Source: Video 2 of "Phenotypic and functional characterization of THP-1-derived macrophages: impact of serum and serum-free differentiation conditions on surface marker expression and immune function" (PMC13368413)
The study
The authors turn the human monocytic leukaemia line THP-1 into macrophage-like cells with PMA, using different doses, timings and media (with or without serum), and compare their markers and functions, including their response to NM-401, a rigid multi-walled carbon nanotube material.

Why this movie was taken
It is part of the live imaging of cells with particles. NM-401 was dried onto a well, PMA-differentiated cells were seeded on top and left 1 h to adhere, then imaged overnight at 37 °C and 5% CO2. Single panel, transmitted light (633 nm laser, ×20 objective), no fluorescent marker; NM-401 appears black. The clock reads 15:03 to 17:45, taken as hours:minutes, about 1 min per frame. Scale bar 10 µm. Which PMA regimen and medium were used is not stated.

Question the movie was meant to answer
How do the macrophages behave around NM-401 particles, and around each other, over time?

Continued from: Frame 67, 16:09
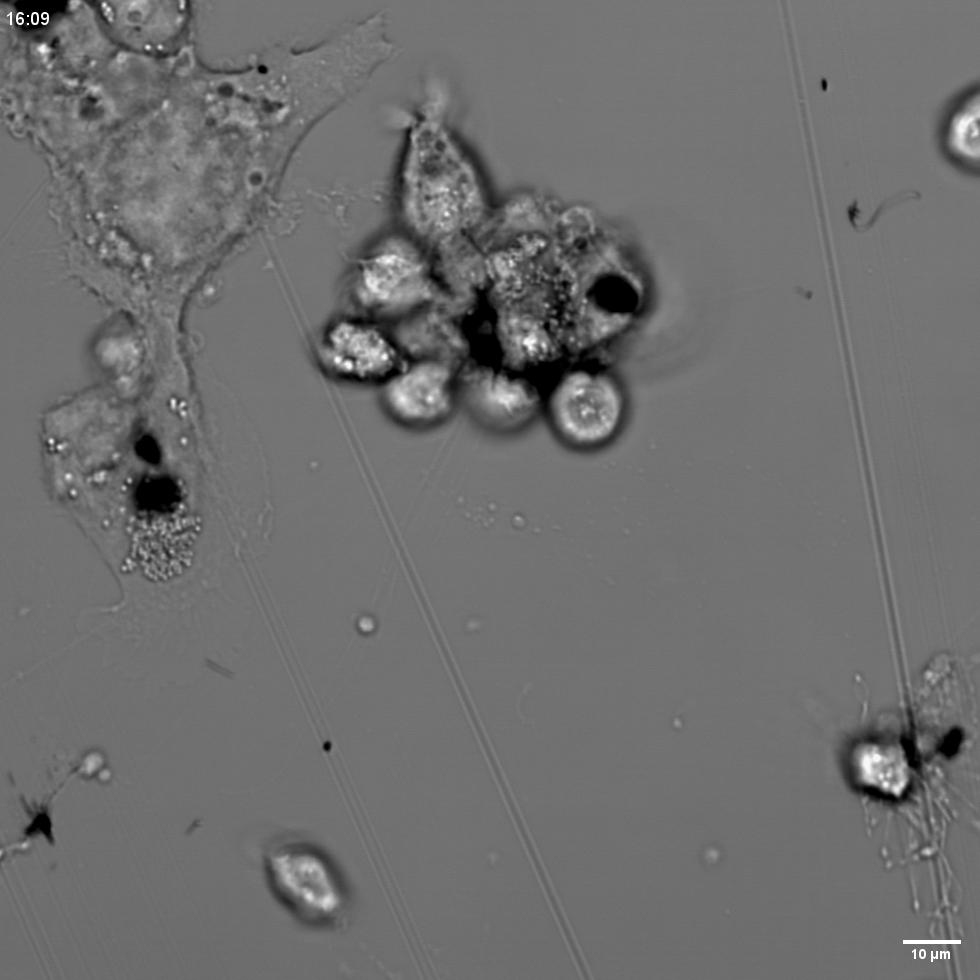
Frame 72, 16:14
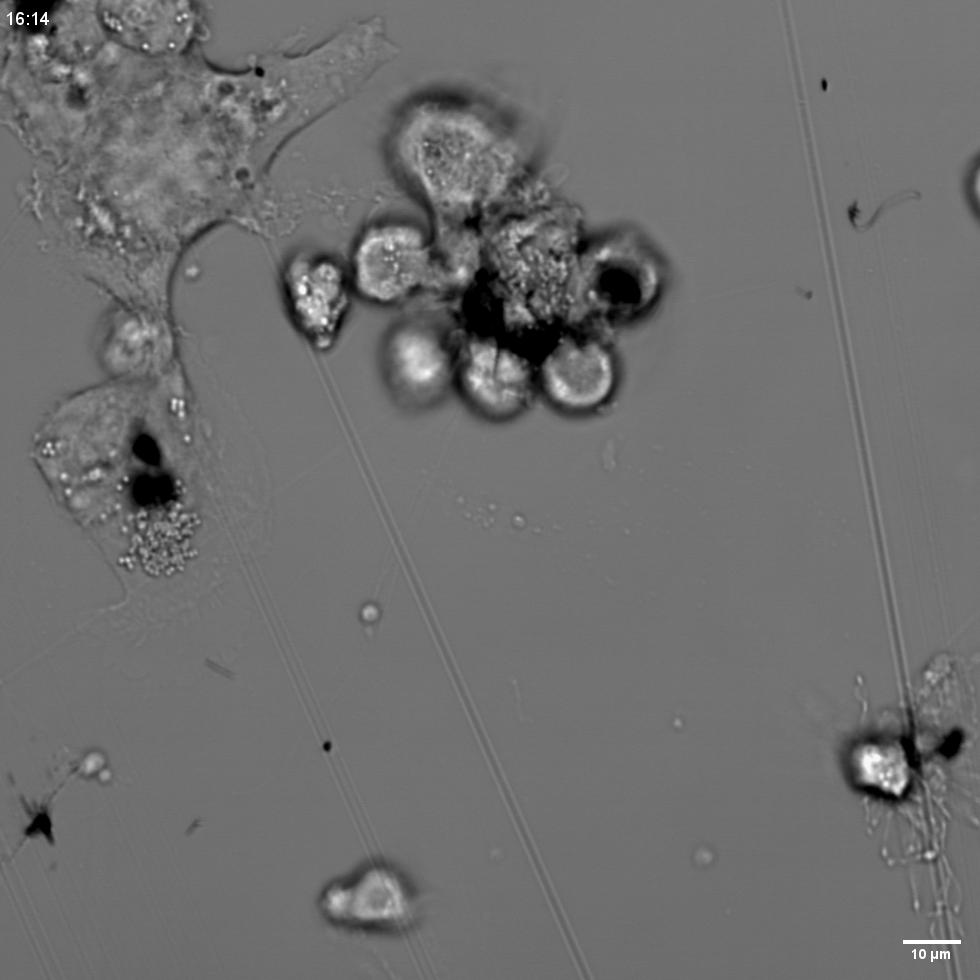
The cluster is loosening at its edge while its core stays bound to NM-401. A granular round cell peels off and moves about 11 µm in four minutes, then stalls, so membership remains reversible. The pear-shaped cell fails to escape: its ruffled front goes out of focus by 16:12, and by 16:13 the cell is a balloon on a narrow stalk, probably because protrusion lost grip while its rear stayed attached. The round cells below move about 6 µm inward, consistent with continued contraction.

The outer agglomerate stays enclosed even as its cell extends and withdraws a pointed ruffle, strengthening the case for uptake. By 16:13 a dark spike from the core crosses one round cell; whether it penetrates is unresolved.

The solitary cell shows what constriction can achieve: its smaller front lobe enlarges as the rear shrinks, carrying it about 12 µm. My earlier “little net travel” no longer holds. The upper-left macrophage's flank draws into a smooth concave arc, suggesting contractile tension between adhesions.

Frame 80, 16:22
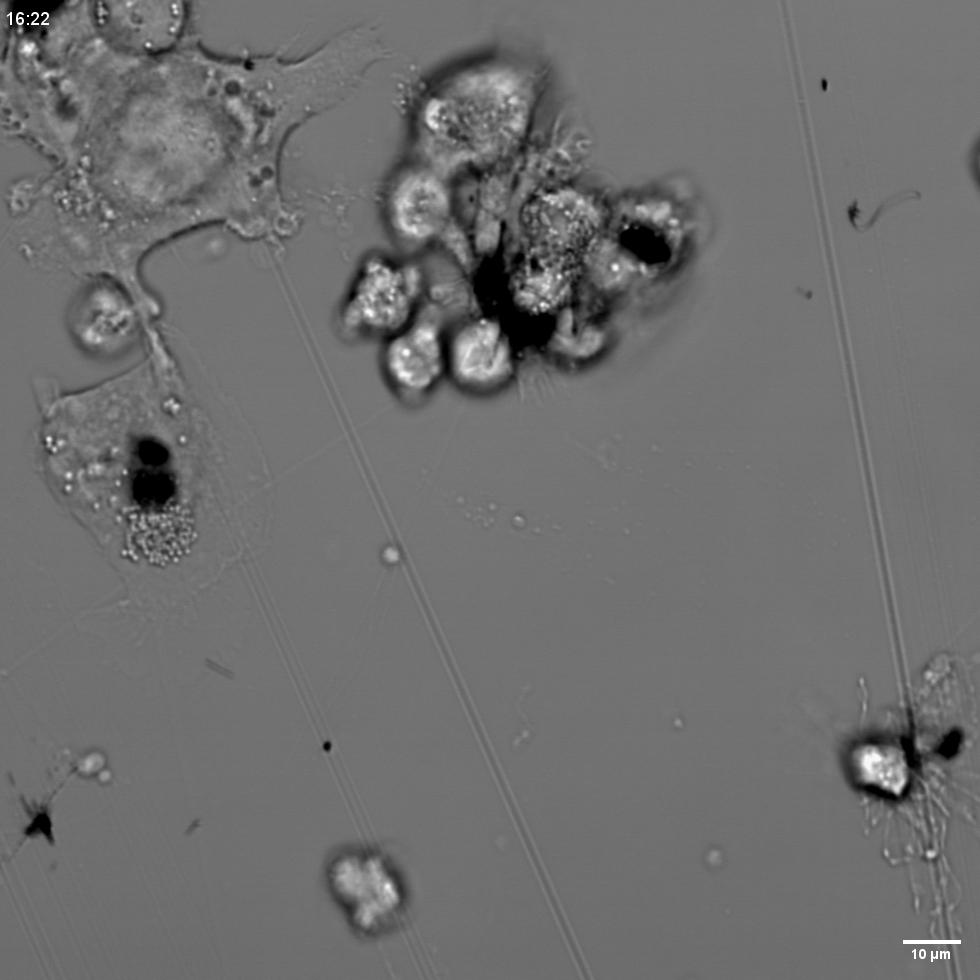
The cluster remakes contacts while its core keeps hold of NM-401. The granular cell that had peeled off stalls until about 16:17, points, then returns rapidly by 16:21, so its departure was temporary. The balloon-like cell shifts about 8 µm outward and broadens, so its narrow-stalk phase was not a collapse. Beside it, a thin process reaches out roughly 20 µm, then retracts by 16:22, probably failing to anchor. Another round cell stays tethered to the core by a stretching strand, which could be membrane.

On the lower flank, a round cell meets a dark spike by about 16:18, spreads into two lobes by 16:19, and remains indented around it. Attempted wrapping of a rigid fibre bundle or simple obstruction both fit; impalement is unproven. The outer agglomerate remains enclosed as its cell moves about 9 µm.

The solitary cell advances, then falls back and becomes multilobed, suggesting cortical blebbing; early death is possible. The upper-left macrophage's flanks draw further inward, and the waist joining it to the particle-bearing spread macrophage thins to a strand, as contractility would predict. Whether these are two adherent cells or one body being pulled apart cannot be told without a membrane marker.

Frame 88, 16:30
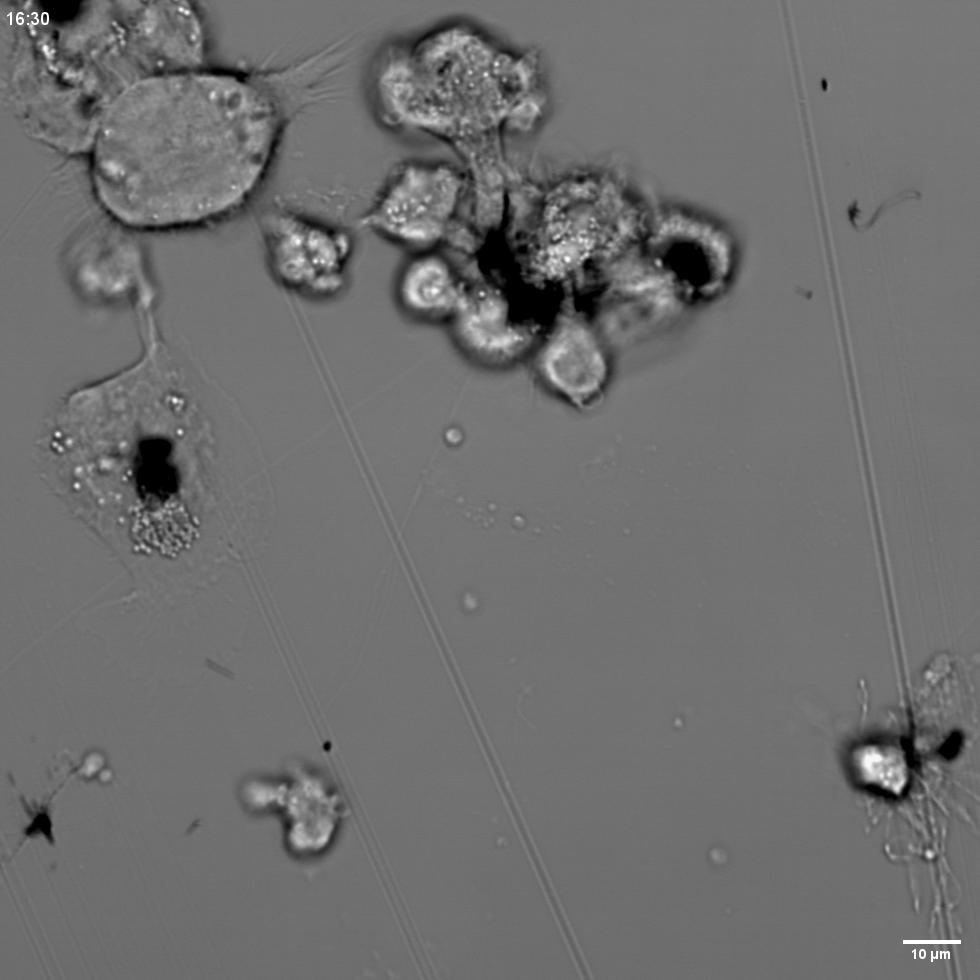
The large upper-left macrophage gives up its spread state within about 5 min: its margins pull in from 16:25 and by 16:30 it is a smooth dome, leaving retraction fibres. Its edge draws away from the strand, which stays on the particle-bearing spread macrophage while its upper end rises out of focus with a small round cell; a link above the focal plane may persist. Cortical myosin tension has probably overcome adhesion after the earlier thinning. Mitotic rounding is an alternative, though PMA usually suppresses division (PMC7347797) and no chromosomes are resolved; injury is also possible.

The NM-401 core holds its satellites but is not itself fixed to the glass, shifting about 4 µm with them. The balloon-like cell spreads a two-cornered ruffled front by 16:26–16:27, then gathers it into a lobed head, still held by a stalk. A second cell bulges from the lower flank from about 16:27 and becomes pear-shaped, likewise tethered. Both appear to be pulling against adhesion or trapped material. The granular cell, untethered, leaves again by about 14 µm.

The outer agglomerate keeps a clear rim as it moves about 8 µm outward, further support for uptake.

The solitary cell advances about 16 µm, extending and withdrawing broad lobes, so my suggestion of early death weakens.

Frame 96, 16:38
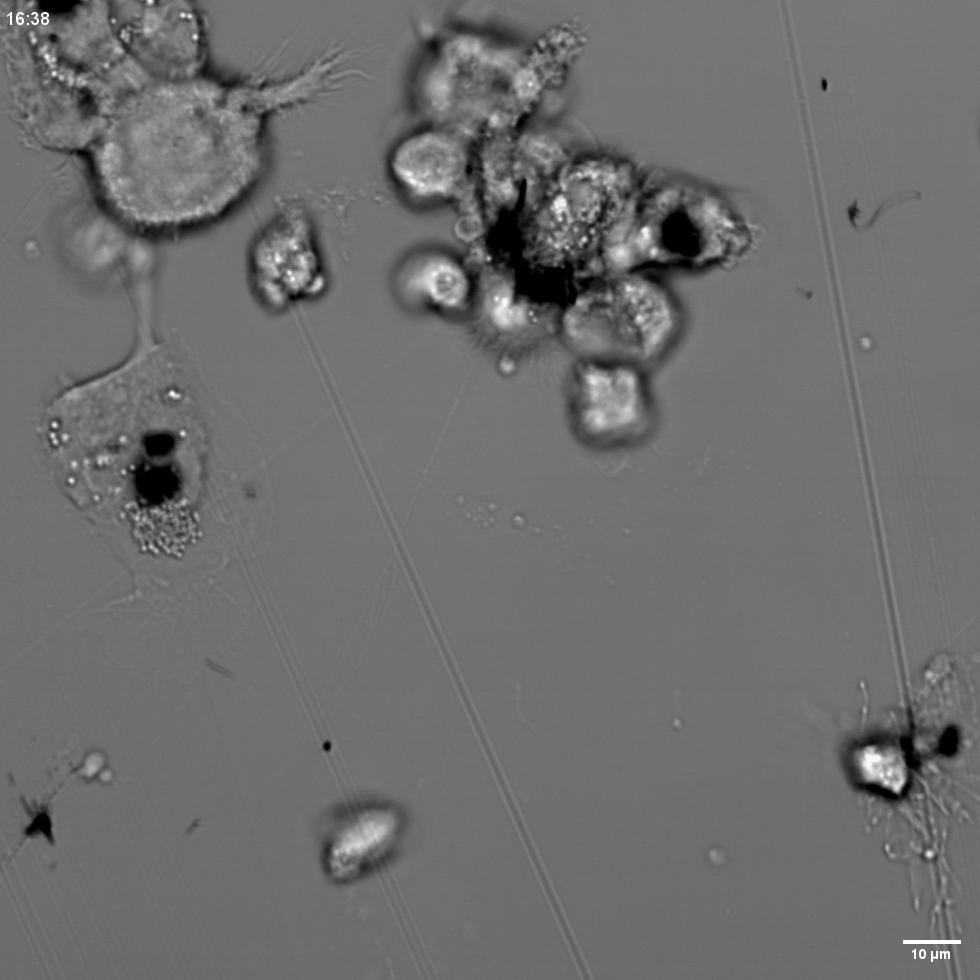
The NM-401 core still holds most of its cells, but the anchor is not absolute. The pear-shaped cell flattens sideways by 16:33, leaves the core and hangs from a granular neighbour newly in focus. By 16:38 it is square-edged and about 9 µm farther out, so my "likewise tethered" overstated its bond to the particles. Beside the core, another cell throws out a forked ruffle at 16:31, then rounds up on a thin strand, probably because its lamella failed to anchor. The balloon-like cell folds its lobes and sends one granular tongue outward by 16:35. The outer agglomerate stays enclosed while its cell ruffles outward twice. The granular cell that left the core stands between it and the rounded macrophage and from 16:31 almost stops changing shape, suggesting a pause or injury.

In the spread macrophage, the two black bodies, which had come into contact by about 16:12, part again from about 16:34. Meeting and parting fits separate phagosomes moved by cytoskeletal motors better than one fused mass.

The upper-left dome shows no cleavage. Its retraction fibres are replaced by a thicker, brush-tipped process, suggesting renewed protrusion, though mitosis is not excluded. The solitary cell advances about 13 µm, then turns back, so its polarity is short-lived.

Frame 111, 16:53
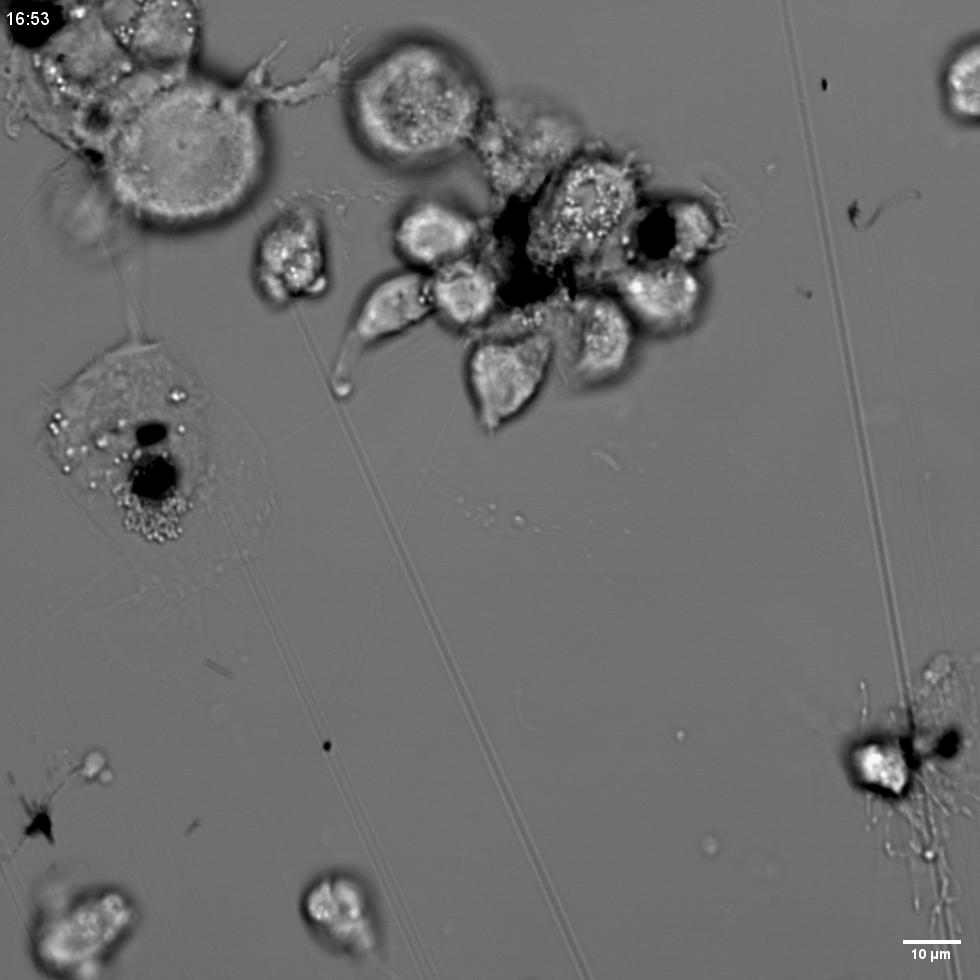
The NM-401 core is reeling its satellite cells back in. The square-edged cell points toward the core at 16:41, slides about 15 µm along the lower flank by 16:45 and spreads a broad contact there, so its departure was temporary. A second round cell, joined by a strand at 16:41, moves about 12 µm inward as that link shortens. Membrane tethers shortened by actomyosin would explain both, though crawling could contribute. The granular cell beside the rounded macrophage is the exception: it neither returns nor visibly reshapes.

Other cells still pull outward. The balloon-like cell stretches away on a stalk by 16:48, swings sideways with a pointed granular front, then rounds up by 16:53, still attached. On the left flank, a cell extends a process whose bulbous tip comes into focus, possibly touching down.

The outer agglomerate shifts inward and its core-facing rim is now hard to see, leaving sealing unproven. In the spread macrophage, the black bodies remain separate, as two compartments would. The rounded upper-left macrophage still shows no cleavage.

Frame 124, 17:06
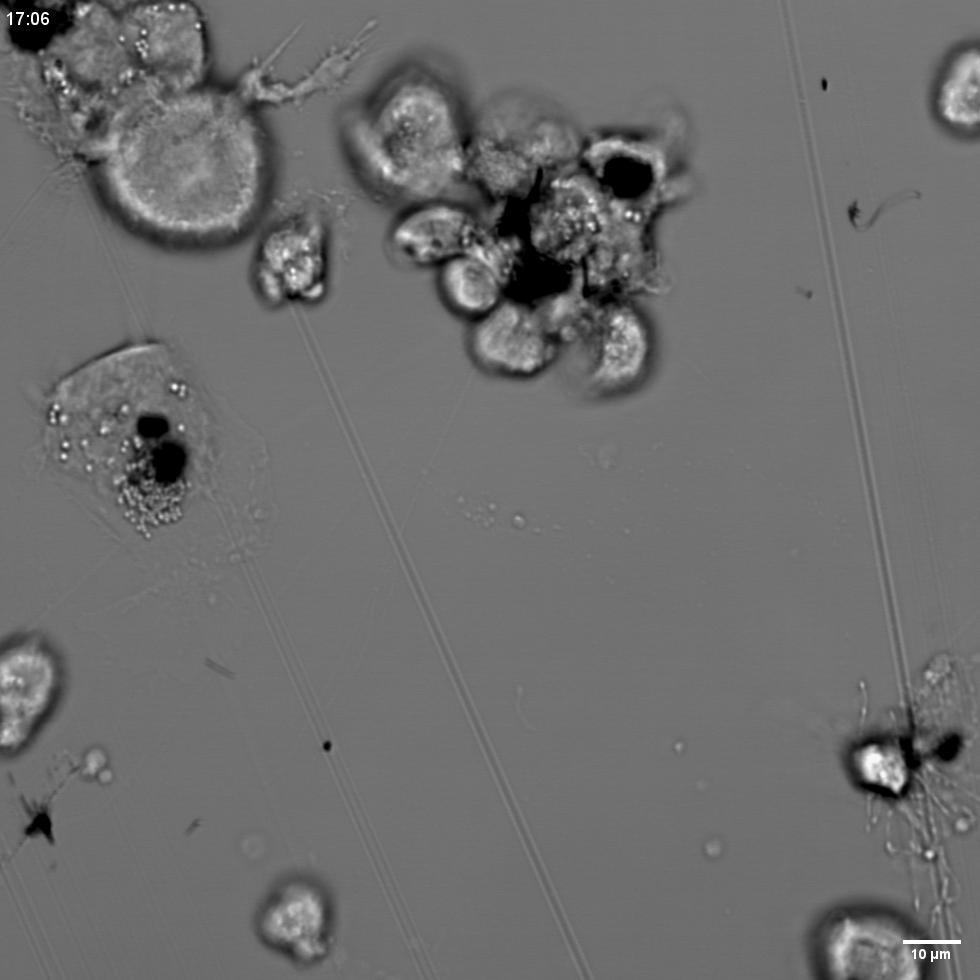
The clearest test of capture comes away from the core. The lower-left cell crawls onto the star-shaped NM-401 particle by 16:59, overlaps it until about 17:02, then moves on; it travels roughly 42 µm overall and leaves the particle unmoved. Its front keeps migrating without stable engagement, so contact and attempted uptake are separable.

At the core, exploratory excursions again end in return. The balloon-like cell draws out its granular stalk and by 16:59 reaches the brush-tipped process of the rounded macrophage, then lets go and rounds up again, its stalk shortening. The bulbous-tipped process is withdrawn by 16:57, so it probably never gripped the glass. A right-flank cell spreads outward, becomes two-lobed, then blurs back against the core.

The outer agglomerate regains a distinct outer rim by 16:57 and shifts about 11 µm with its cell, supporting uptake. Inside the spread macrophage, the larger black body moves further than the smaller, again favouring separate compartments.

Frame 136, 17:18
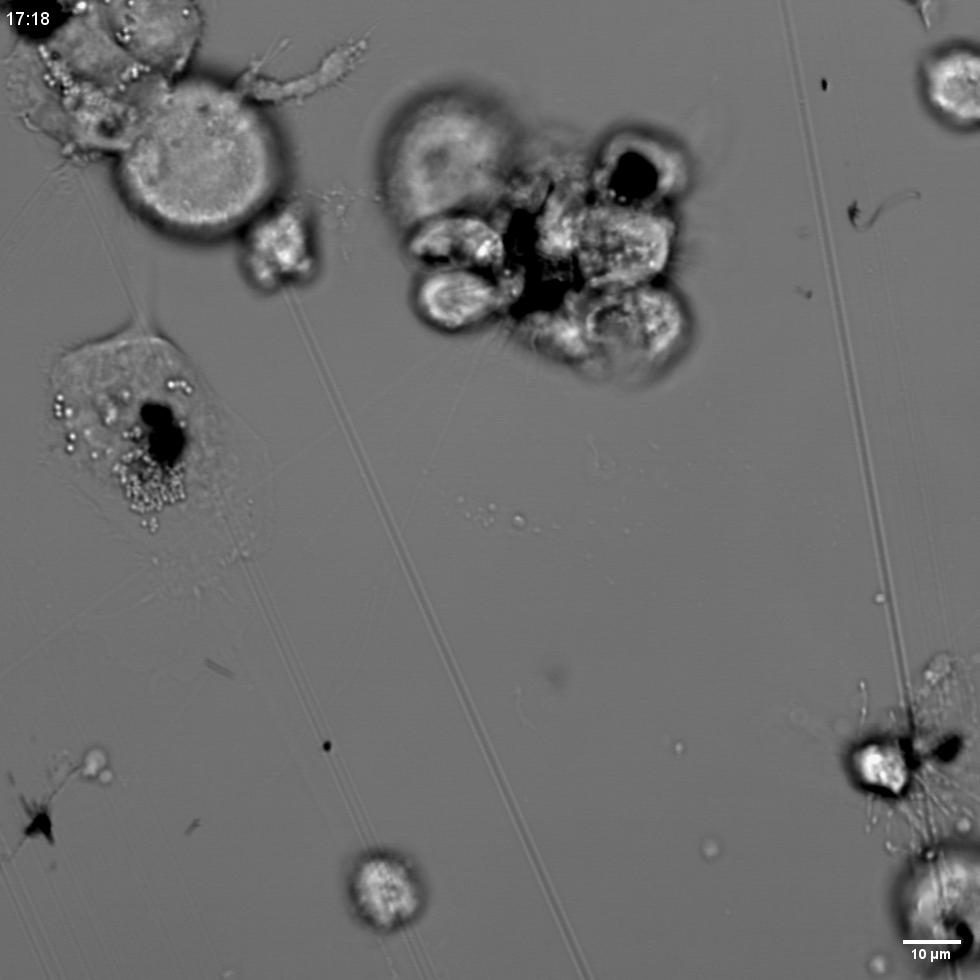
The NM-401 core is drawing its cells into a tighter rosette, and contraction now outweighs exploration. The balloon-like cell swings about 9 µm inward and rises out of focus from 17:12, while a lower-flank cell slides up and blurs against the core. On the right flank, a cell withdraws its ruffles, leaving short fibres like retraction fibres.

The cell holding the outer agglomerate ruffles until about 17:14, then rounds up. By 17:16 a continuous rim encircles the particle, strong support for uptake, although one plane cannot prove sealing.

In the spread macrophage, the two black bodies approach and merge in outline from about 17:12. Phagosome fusion could explain this, but the bodies touched and parted earlier, so renewed contact or overlap is as likely. The cell's upper margin ruffles, then is pulled to a point along the strand left from its link to the upper-left macrophage.

The granular cell, almost unchanged since 16:31, shifts about 3 µm to rest against the rounded macrophage at 17:08, and may be pulled or pushed rather than crawling. The solitary cell passes through another dumbbell and advances about 16 µm. The lower-left cell leaves view with its star-shaped particle abandoned. The rounded macrophage still shows no cleavage after 48 min, making mitosis less likely.

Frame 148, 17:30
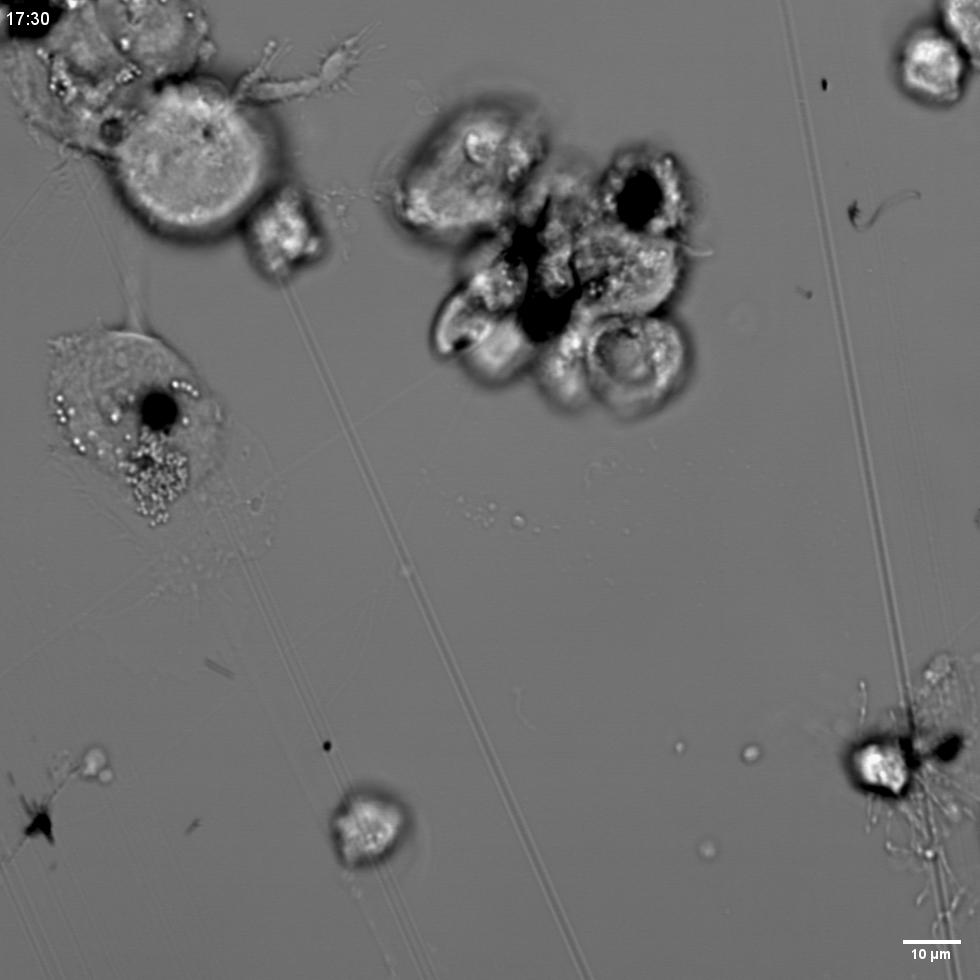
The rosette is not simply tightening: its cells probe outward and are drawn back while the NM-401 core holds them. Lower-flank cells bulge outward until about 17:24, then crowd inward, and the balloon-like cell lowers into focus, stretches sideways and shortens. Thus my claim that contraction outweighs exploration described only a phase.

The outer agglomerate keeps its cellular rim through repeated ruffling, and by 17:24 bright granules ring it. These could be vesicles gathering around a phagosome, strengthening the case for uptake; lysosomes cannot be identified without a marker. A lower-right cell of the rosette now shows a circular internal outline: a vacuole, nucleus or overlapping cell could explain it.

In the spread macrophage, the black outline shrinks to a compact disc, favouring stacking or tipping over simple fusion. The large cell at the lower right of the field, a passer-by since about 17:00, leaves view. The beaded fibres it uncovers belong to its bright neighbour, which spread them before 16:01, has not moved since and keeps its NM-401. The solitary cell sprouts three lobes at 17:22, then consolidates and advances about 11 µm.

